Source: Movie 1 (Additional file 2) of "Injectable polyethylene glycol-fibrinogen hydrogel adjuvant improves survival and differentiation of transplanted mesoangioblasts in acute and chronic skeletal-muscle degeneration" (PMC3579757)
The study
The authors embed mesoangioblasts (vessel-associated progenitor cells able to form skeletal muscle) in PF, a light-polymerised hydrogel. They examine the cells in culture, then test the gel as a carrier for injecting them into injured or dystrophic mouse leg muscle.

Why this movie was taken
It belongs to the in vitro description of mesoangioblasts cultured inside 8 mg/ml PF. The caption says a mesoangioblast-derived myotube embedded in the gel is filmed; it does not say where in the field it lies. One greyscale transmitted-light view, with no fluorescent marker; the black strip at the right is empty. The cells lie in a three-dimensional gel, so some are out of focus. The species is not stated for this movie (mouse and human cells were both used in the paper), nor are culture age, frame interval, duration or scale; no clock or scale bar is visible.

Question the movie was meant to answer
What do the myotube and the surrounding cells look like in the gel, and what, if anything, do they do during the recording?

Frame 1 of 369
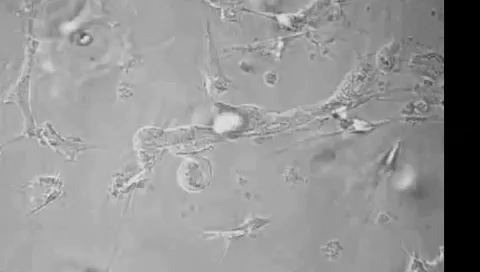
Mesoangioblasts, progenitors associated with vessel walls, are being filmed as they build muscle inside a soft scaffold. In PEG-fibrinogen, the fibrinogen backbone is known to offer adhesion sites and protease-cleavable sequences, so cells can grip the gel and carve room to spread, while the PEG crosslinks hold it together. Myogenic cells normally leave the cell cycle, align and fuse into multinucleated myotubes, then assemble sarcomeres. If excitation and calcium release mature too, a myotube can twitch without a nerve. The recording can test whether this one does, and whether its neighbours crawl, remodel or get pulled through the matrix.

The culture already looks well advanced. A thick, continuous cord, far longer than any neighbour, crosses the field with a blunt, bent end and a granular opposite part; it is probably the myotube, although nuclei and striations cannot be resolved, and closely aligned cells could look similar. Around it, spindle-shaped and branched cells extend thin processes, showing that they have attached to the gel and spread, including a slender cell below the cord's granular part. Other cells remain round, and small granular clusters may be dying cells or remnants. Some bodies lie at other depths, as expected in 3D. One still frame cannot show contraction or migration.

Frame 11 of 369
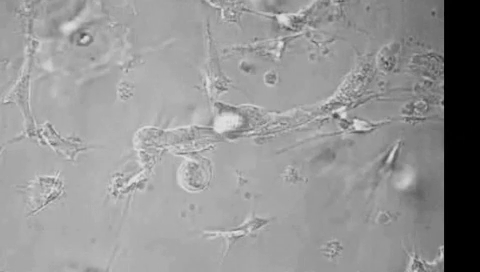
The myotube and its neighbours stay mechanically quiet over these first ten frames. The cord's blunt, bent end, its granular part and the round cell beside it keep their outlines and spacing, and the branched cells hold their positions. Fine processes, such as those on the spiky cell beyond the blunt end and the long fibre-like extension below the cord, look crisper only because the video compression settles, so this is not outgrowth.

The stillness means that no twitch was caught and that no cell visibly crawled or pulled on the gel. It does not show that the myotube cannot contract: cultured myotubes are known to rest between spontaneous contractions, and the frame interval is unknown, so this could be a brief pause. It does give a resting reference: a later shortening of the cord that tugs attached cells would stand out against this baseline, and a stage shift would instead move every cell together.

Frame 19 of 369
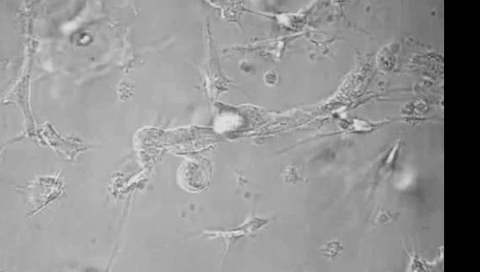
The myotube stays at rest, and nothing around it is visibly pulling. From the blunt bend to the ragged piece hanging below it, the cord keeps its length and angle, and the round cell tucked under it keeps its distance from the cord. The long strand running from that ragged piece into the gel looks slightly better defined, but its course is unchanged, so this is again compression settling rather than growth or tightening.

The neighbouring spindle and branched cells also hold their shapes and contacts, so there is no sign that they are crawling or that the matrix is being deformed. The quiet stretch is now longer, but without a known frame interval it still cannot separate a myotube pausing between twitches from one that does not contract. Steady tension balanced by the gel would also be invisible here, because only a change in force would move these attached cells.

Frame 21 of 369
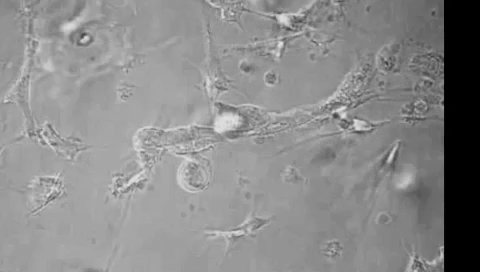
The myotube and the surrounding cells remain at rest over these two frames. The cord keeps its length and its blunt bend, the round cell beneath it stays in place, and the bright spindle cell alongside the granular part keeps its position and its thin processes. The out-of-focus tapered cell deeper or shallower in the gel, and the small round cell near it, also hold their spacing, so no pull is visibly reaching them through the matrix.

Fine spines and granules look softer or patchier only because the video was recompressed, so they give no evidence of cells retracting processes or breaking up. The interval adds almost nothing to the case for or against contractility: a myotube between twitches would look the same.

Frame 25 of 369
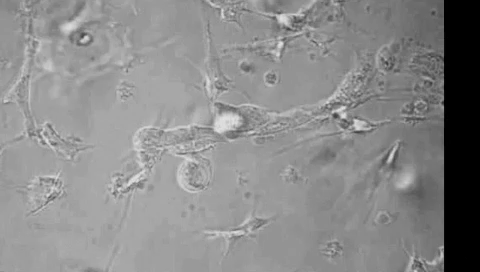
The myotube is still at rest, and the cells around it neither crawl nor get pulled. The cord's blunt bend, the ragged piece hanging from it and the smooth-edged round cell beneath it keep the same shapes and spacing throughout. The round cell forms no blebs, and the spiky and branched neighbours keep their processes, so no cell is visibly rounding up, dying or spreading over this short stretch.

The strand leading from the ragged piece into the gel is sharper again along an unchanged path, as expected from renewed compression detail rather than growth. Its straightness would fit a process held taut between anchorage points, but without movement that remains a guess. The strand and the ragged piece are still useful places to watch: if they are mechanically joined to the cord, a contraction should probably displace them along with its blunt end.

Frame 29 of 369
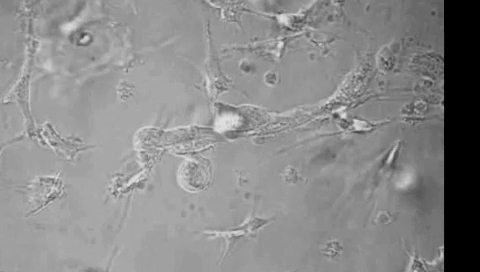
The myotube and its neighbours remain at rest over these four frames. The cord neither shortens nor bulges between its blunt bend and granular part, and the ragged piece and its strand keep their positions, so no contractile pull is reaching these likely points of attachment. The bright spindle cell beside the granular part also keeps its processes and its distance from the tapered, out-of-focus cell, which argues against a local tug through the gel on that side.

The faint lines around the tapered cell change only in clarity, as the compression varies, and do not show processes growing or the matrix being remodelled. Crawling and gel cleavage usually take minutes to hours, so their absence says little if these frames are closely spaced. The myotube could still be pausing between twitches.

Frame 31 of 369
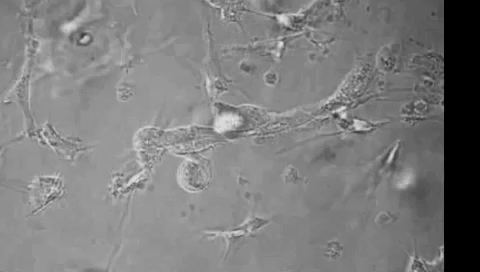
The myotube stays at rest across these two frames, and its surroundings carry no visible load. Its granular part keeps its width and its angle to the rest of the cord. The bright spindle cell beneath it, the clustered round cells beyond its end and the tapered, out-of-focus cell all keep their spacing. A shortening large enough to strain the gel should have shifted the closest of these first, so any force the cord exerts here is either steady or too small to see.

The isolated granular clusters lose their spiky edges and the faint lines beside the tapered cell smear, but this is a fresh loss of compression detail, not cells fragmenting or withdrawing processes. The myotube could still be either between twitches or non-contractile.

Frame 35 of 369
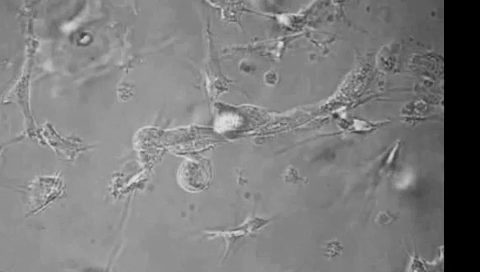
The myotube stays at rest over these four frames. The round cell under the cord keeps its outline and its narrow bridge to the cord's lower edge, and the slender cell farther below holds its processes. If that bridge is a real attachment rather than an overlap in depth, even a small shortening of this segment should drag or tilt the round cell, so no brief twitch is detectable here.

Where the cord narrows beside the bright rounded body, it shows fine lines running along its length. They would fit bundles of cytoskeleton or early myofibrils aligned with the axis of pull, but the borders of cells packed side by side would look the same, and no cross-striations are resolved to show assembled sarcomeres. The cord may therefore have an organised interior, but whether it can contract is still open.

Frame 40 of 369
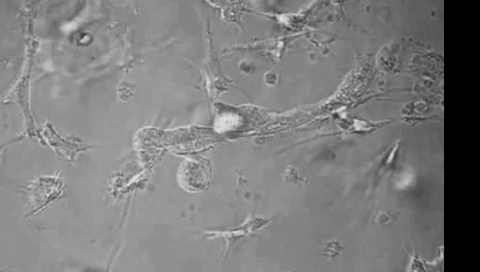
The myotube is still at rest over these five frames, and no neighbour moves relative to it. Where the granular part tapers into the narrower cord, the small bright body and the spindle cell beside it keep the same contact and spacing in every frame. This is a sensitive place to look, because shortening on either side should slide or tilt these small bodies against the cord's edge, so no brief twitch is detectable here.

The coarse granules inside the broad part also keep their arrangement, which argues against a local contraction that stirs the cell's interior without moving its ends. What the granules are is not resolved; vesicles, lipid droplets or crowded organelles would all fit, and so would a separate cell pressed against the cord. The myotube may still be between twitches or unable to contract.

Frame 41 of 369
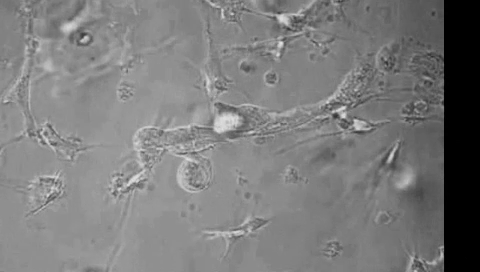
The myotube remains at rest across this single frame step: its blunt bend, the ragged piece below and the strand running into the gel all keep their positions, so no pull reaches this end of the cord.

The branched neighbour facing the blunt end holds a thin process pointed toward the cord. The process now seems to reach farther across the gap, but its base and the cell body have not moved and fine detail sharpened across the field at the same time, so this is most likely recovered compression detail rather than sudden outgrowth. Such a process could be probing or gripping the gel, and myogenic cells are known to extend processes toward partners before fusing, but no contact with the cord is resolved here. A faint, rounded outline beside the ragged piece also stays unchanged; it could be a smooth bleb or a cell at another depth, and it is not visibly swelling or retracting.

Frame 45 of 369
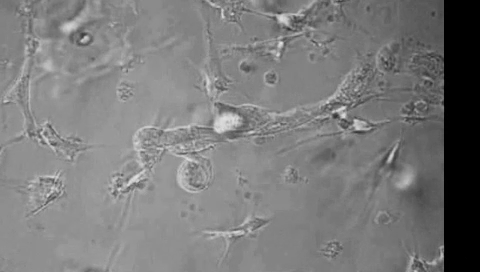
The myotube stays at rest over these four frames, with no pull reaching the structures at its blunt end. The bend, the ragged piece, the strand below it and the bridged round cell all keep their positions and angles, so no twitch is detectable.

The branched neighbour's process toward the cord fades and partly returns while its base stays fixed. This supports the earlier reading that its apparent lengthening was recovered image detail, since a growing process should keep its gain and a retracting one should usually pull back steadily. The process is therefore best treated as a stable extension into the gel, probably anchored by adhesions to the fibrinogen, with its true tip unresolved. The faint rounded outline beside the ragged piece also keeps its size, so if it is a bleb, it is not visibly cycling here. Whether the myotube can contract remains open.

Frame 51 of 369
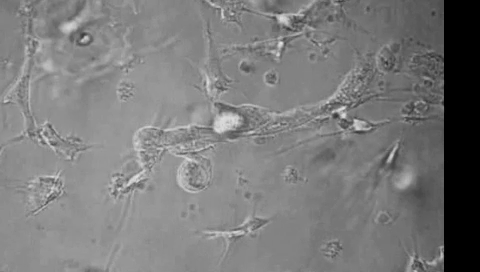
The myotube stays at rest over these six frames, and the cells beyond its blunt end show no sign of pulling or being pulled. The branched neighbour keeps its angular body, its process toward the cord, and its junction with two long, thin extensions on the far side. Whether those extensions belong to it or to adjoining cells is not resolved. Arms anchored in several directions would probably hold such a cell in balanced tension, so a tug from the cord's side should tilt the body or bend the junction, and neither happens.

The spiky cell nearby also keeps its straight, rod-like edge and its short spines. That edge would fit a stiff actin bundle strung between adhesions to the fibrinogen, although a folded cell margin could look the same. Its fainter trailing processes vary only with compression. Contractility remains undecided.

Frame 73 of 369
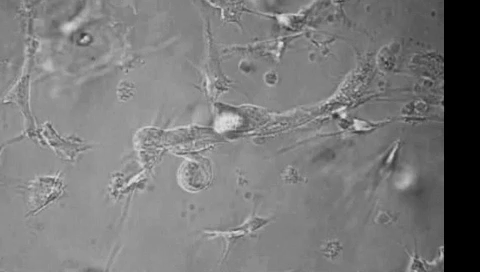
The myotube stays at rest over these 22 frames, the longest stretch compared so far, with no lasting shortening and no tug on the cells touching it. The upright spindle cell that meets the cord beside the bright rounded body keeps its long process, its side spines and its angle to the cord. If it is attached there rather than overlapping in depth, it would be pulled sideways by any sustained shift of the cord's middle. The bright body also keeps its place; it is probably a rounded cell on or above the cord, but its identity is not resolved.

Below the cord, the slender cell holds its three-pointed shape, and the granular clusters neither disperse nor shrink, so neither crawling nor progressive breakdown is visible. Slight differences at fine tips are within the compression flicker. The longer quiet period makes frequent, large contractions less likely so far, but widely spaced or very brief twitches remain possible.

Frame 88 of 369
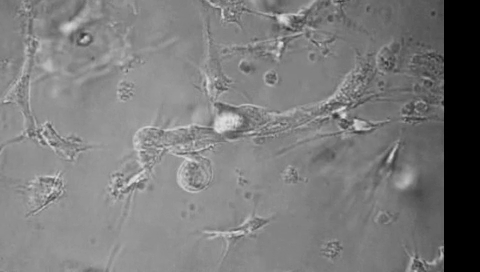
The myotube contracts for the first time in the recording. At frames 77 to 80 its blunt end and its granular part move toward each other at the same moment, then recoil, and by frame 88 the cord is almost back at its resting length. The shortening is only about half a percent of the cord's length, so it is easy to miss by eye, but the opposite motion of the two ends rules out a stage shift. The fast onset, brief hold and relaxation fit actin and myosin pulling in working sarcomeres after a calcium release, although neither calcium nor striations are visible.

The pull also shows what is attached. The bridged round cell is carried along by about half the blunt end's movement, so its bridge is probably a real link, although nearby gel could also drag it; its outline does not change, so it is not visibly blebbing or merging. The bright rounded body and the upright spindle cell hardly move along the cord but shift slightly toward the spindle cell's far end, as expected if the shortening cord straightens its gentle bow.

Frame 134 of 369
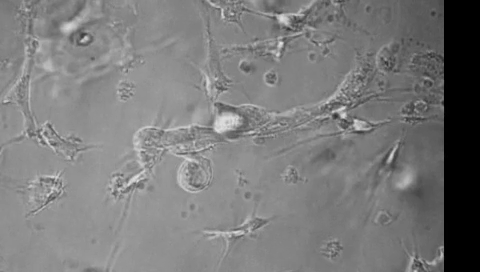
The myotube twitches again at frames 105 to 110, about 28 frames after its first contraction began. The blunt end and the granular part again converge together, reach their peak almost at once and relax in stages, with about four fifths of the first shortening. At frame 134 the blunt end has perhaps just begun to move inward again, while the granular part has not.

The ragged piece and the bridged round cell are drawn along by roughly half the blunt end's movement. The strand in the gel, the branched and spiky cells beyond the blunt end, the slender cell below and the tapered, out-of-focus cell stay in place. The force therefore reaches what adheres to the cord or lies against it, but the gel takes up the strain over a short distance; a weaker pull on distant cells could lie below what can be resolved.

Repetition makes a chance movement unlikely. Cultured myotubes are known to fire action potentials and contract without nerves (PMC5095645), so spontaneous excitation is likely here, but a stimulus outside the picture cannot be excluded.

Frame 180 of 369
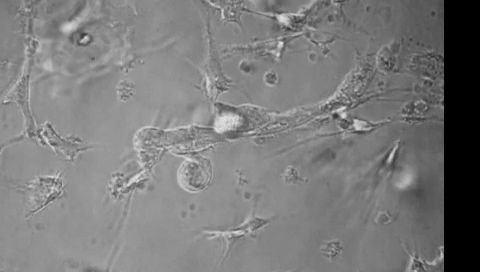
The myotube contracts twice in these 46 frames, at 135 to 136 and at 157 to 164, so it is now twitching repeatedly. Both onsets are abrupt, but the first contraction is mostly over after two frames while the second is held for about eight. A longer hold could mean longer calcium release or twitches that partly merge; the movie cannot tell these apart. Both are somewhat weaker than the first contraction.

The granular part moves as a block toward the cord's middle, its granules travelling with it, which supports its belonging to the contracting cord, or at least being firmly joined to it. The bright spindle cell beside it follows by about half as much, so it is probably attached there or held in gel that the cord drags. The tapered, out-of-focus cell keeps its position, so the pull fades before reaching it. After each contraction the ends return to about where they started: elastic recoil of the gel and attachments probably re-extends the relaxed myotube. No neighbour crawls or rounds up.

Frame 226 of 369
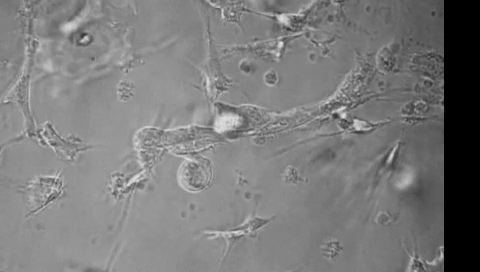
The myotube keeps twitching, contracting at frames 185 to 192 and 205 to 210 and lying relaxed again by frame 226. The first of these builds in steps over about four frames where the others rose almost at once, which might reflect slower or staggered activation along the cord, although the compressed video can also break a smooth rise into steps. The contractions since frame 135 have started 20 to 28 frames apart. This uneven spacing fits spontaneous firing better than simple pacing at a fixed rate.

Both shorten the cord by only about two thirds to three quarters of the first contraction, and each is followed by full recoil. The bridged round cell is pulled and released each time without flattening, detaching or visibly merging, so whatever holds it to the cord survives repeated loading. Above the cord, the long granular cell and the linked branched cells show no detectable displacement, so they are not mechanically coupled to this myotube strongly enough to follow it.

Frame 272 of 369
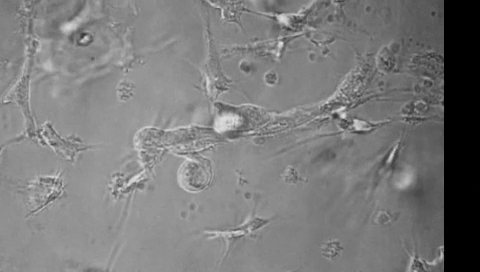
The myotube contracts at frames 227 to 234 and 251 to 256, and a third contraction that began at 271 is still under way at frame 272. The first two are about half again as strong as the one at frame 205 and match the first of the recording. Their strength therefore rises and falls, and the myotube shows no steady fatigue. Differences in calcium release, or in how much of the contractile material is active, would both give graded shortening; neither is visible.

The blunt end and the granular part converge while the bright rounded body stays nearly fixed along the cord, so most of the shortening falls in the segment between them, on either side of that body. The middle also lifts slightly toward the upright spindle cell as the bowed cord straightens, and that cell is nudged the same way. The faint slanting streaks above the cord move little if at all, unlike the edge beside them; they probably belong to another cell or lie anchored in gel at another depth.

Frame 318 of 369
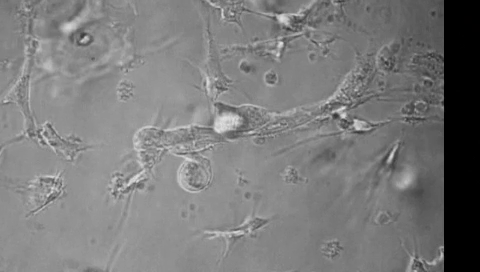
The myotube holds the contraction in progress at frame 272 until about frame 276, relaxes within a few frames, and then stays quiet to frame 318. This contraction is one of the weakest so far, with little more than half the shortening of the strongest. The pause of about 40 frames is longer than the gaps between the earlier twitches, so the run of contractions has stopped, at least for now.

Nothing in the picture shows why. The membrane may simply fail to reach threshold for a while, or calcium stores and ion gradients may need to recover; fatigue is possible after the weak last twitch, but the cord shows no lasting contracture or detachment. The stretch beside the bright rounded body keeps its smooth upper edge, and the dark peak beneath the upright spindle cell and the bridged round cell hold steady once the pull ends. Their return to resting positions shows that the cord and its attachments recover elastically. Neighbours keep their processes, although viability is not measured.

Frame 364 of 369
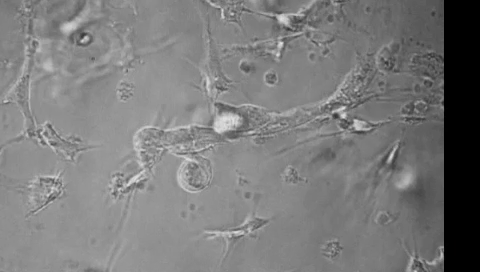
The myotube ends its long pause with a strong contraction at frames 351 to 356, about 80 frames after the previous one began, and has relaxed by frame 364. The blunt end and granular part snap together within about a frame, hold for four and then relax. The shortening is as large as in the first contraction, so the pause did not come from lasting exhaustion or damage. Rest might let the calcium stores refill and strengthen the next twitch, but contractions as strong as these also came only 20 to 25 frames apart, so rest is not required.

The bridged round cell and the other attached cells shift with the cord and return, while distant neighbours neither move nor crawl. The abrupt rise and quick relaxation look like muscle twitches filmed at something close to video rate, which would put most of them roughly one or two seconds apart and make the whole movie too short to show migration. The frame interval is not given, so these times remain a guess.

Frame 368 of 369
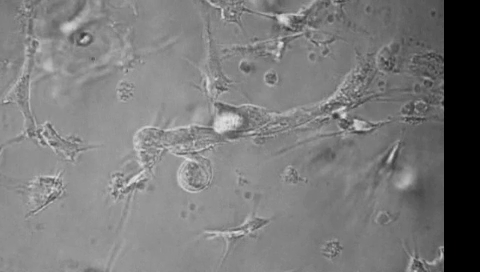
The myotube ends the recording relaxed, between contractions. Across these last consecutive frames its granular part does not shorten, and the bright spindle cell beneath it keeps its dark, rounded neighbours and both processes. The tapered, out-of-focus cell also keeps its tip and its distance from the blurred bright body beside it. The faint streaks trailing from it vary only with compression, which gives no evidence of processes growing or of matrix being cleaved.

The relaxed cord lies where it did before its last twitch, so the repeated pulling has left no visible lasting shortening and has not torn it from its attachments. The movie therefore supports a contractile myotube held elastically in the gel among spread cells that do not visibly move by themselves. Contractility implies that some working sarcomeres and calcium release are present, but not how mature they are. Sarcomere staining, calcium imaging and a timed recording with and without blockers of excitation would test that, and show whether the rhythm is its own.

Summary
Mesoangioblasts can leave the cell cycle, fuse into myotubes and, once sarcomeres and calcium release mature, contract without a nerve. In PEG-fibrinogen, the fibrinogen supplies adhesion and protease-cleavage sites, letting cells grip, spread and resist pull. At frame 1 a long cord already lies among spindle-shaped, branched and round cells. It rests until frame 76, then contracts ten times, starting at frames 77, 105, 135, 157, 185, 205, 227, 251, 271 and 351, and relaxes after each. Each time the blunt end and the granular part move toward each other together, by at most about half a percent of the cord's length, so the twitches are easy to miss by eye. The bridged round cell, the ragged piece and the bright spindle cell are dragged along; distant neighbours stay put, and none crawls or rounds up. Early sharpening of detail, and a branched cell's process that seemed to lengthen at 41 and faded by 45, followed compression, not growth. Real times are unknown.

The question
The movie answers this: the myotube contracts repeatedly inside the gel. In appearance it is a thick, continuous cord with a blunt, bent end and a granular part, surrounded by spread cells with thin processes, round cells and granular clusters. Nuclei and striations are unresolved, but its coordinated shortening and recoil now support calling it a myotube. The first nine contractions began 20 to 30 frames apart, followed by a pause of 80 frames between onsets. The cells do not visibly migrate or fuse, but if the movie runs near video rate it is far too short for that. The trigger is not shown; uneven spacing fits spontaneous firing. In a later study, young myotubes from mouse mesoangioblasts in the same type of gel also contracted spontaneously, which the authors say is usually not seen on plastic (PMC4403043).

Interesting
1. Most shortening falls in the middle of the cord, on either side of the bright rounded body, while the granular part is pulled along almost as a block (for example frames 77 to 80 and 251 to 256). The middle may hold more mature myofibrils, or the ends may be stiffer or crowded with organelles. Confidence is high for the movement, moderate for its location and low for the cause. Staining alpha-actinin and nuclei after filming, with calcium imaging, would test it.

2. The twitches reveal what is mechanically joined. The bridged round cell follows the cord by roughly half the blunt end's movement and springs back, whereas the branched, spiky, slender and tapered cells do not follow. The upright spindle cell is nudged along its own length as the bowed cord straightens. Confidence is high for the movement and moderate for direct attachment, since nearby gel could also drag a cell. Membrane dyes, cadherin staining and beads in the gel would separate these.

3. The contractions vary nearly twofold in strength and stop for a while after frame 276, then return at full strength at 351. Bursts of membrane firing, uneven calcium release or partial fatigue could each explain this. Confidence is high for the pattern and low for its cause. A longer timed recording with calcium or voltage imaging, and blockers of sodium channels or acetylcholine receptors, would distinguish them.

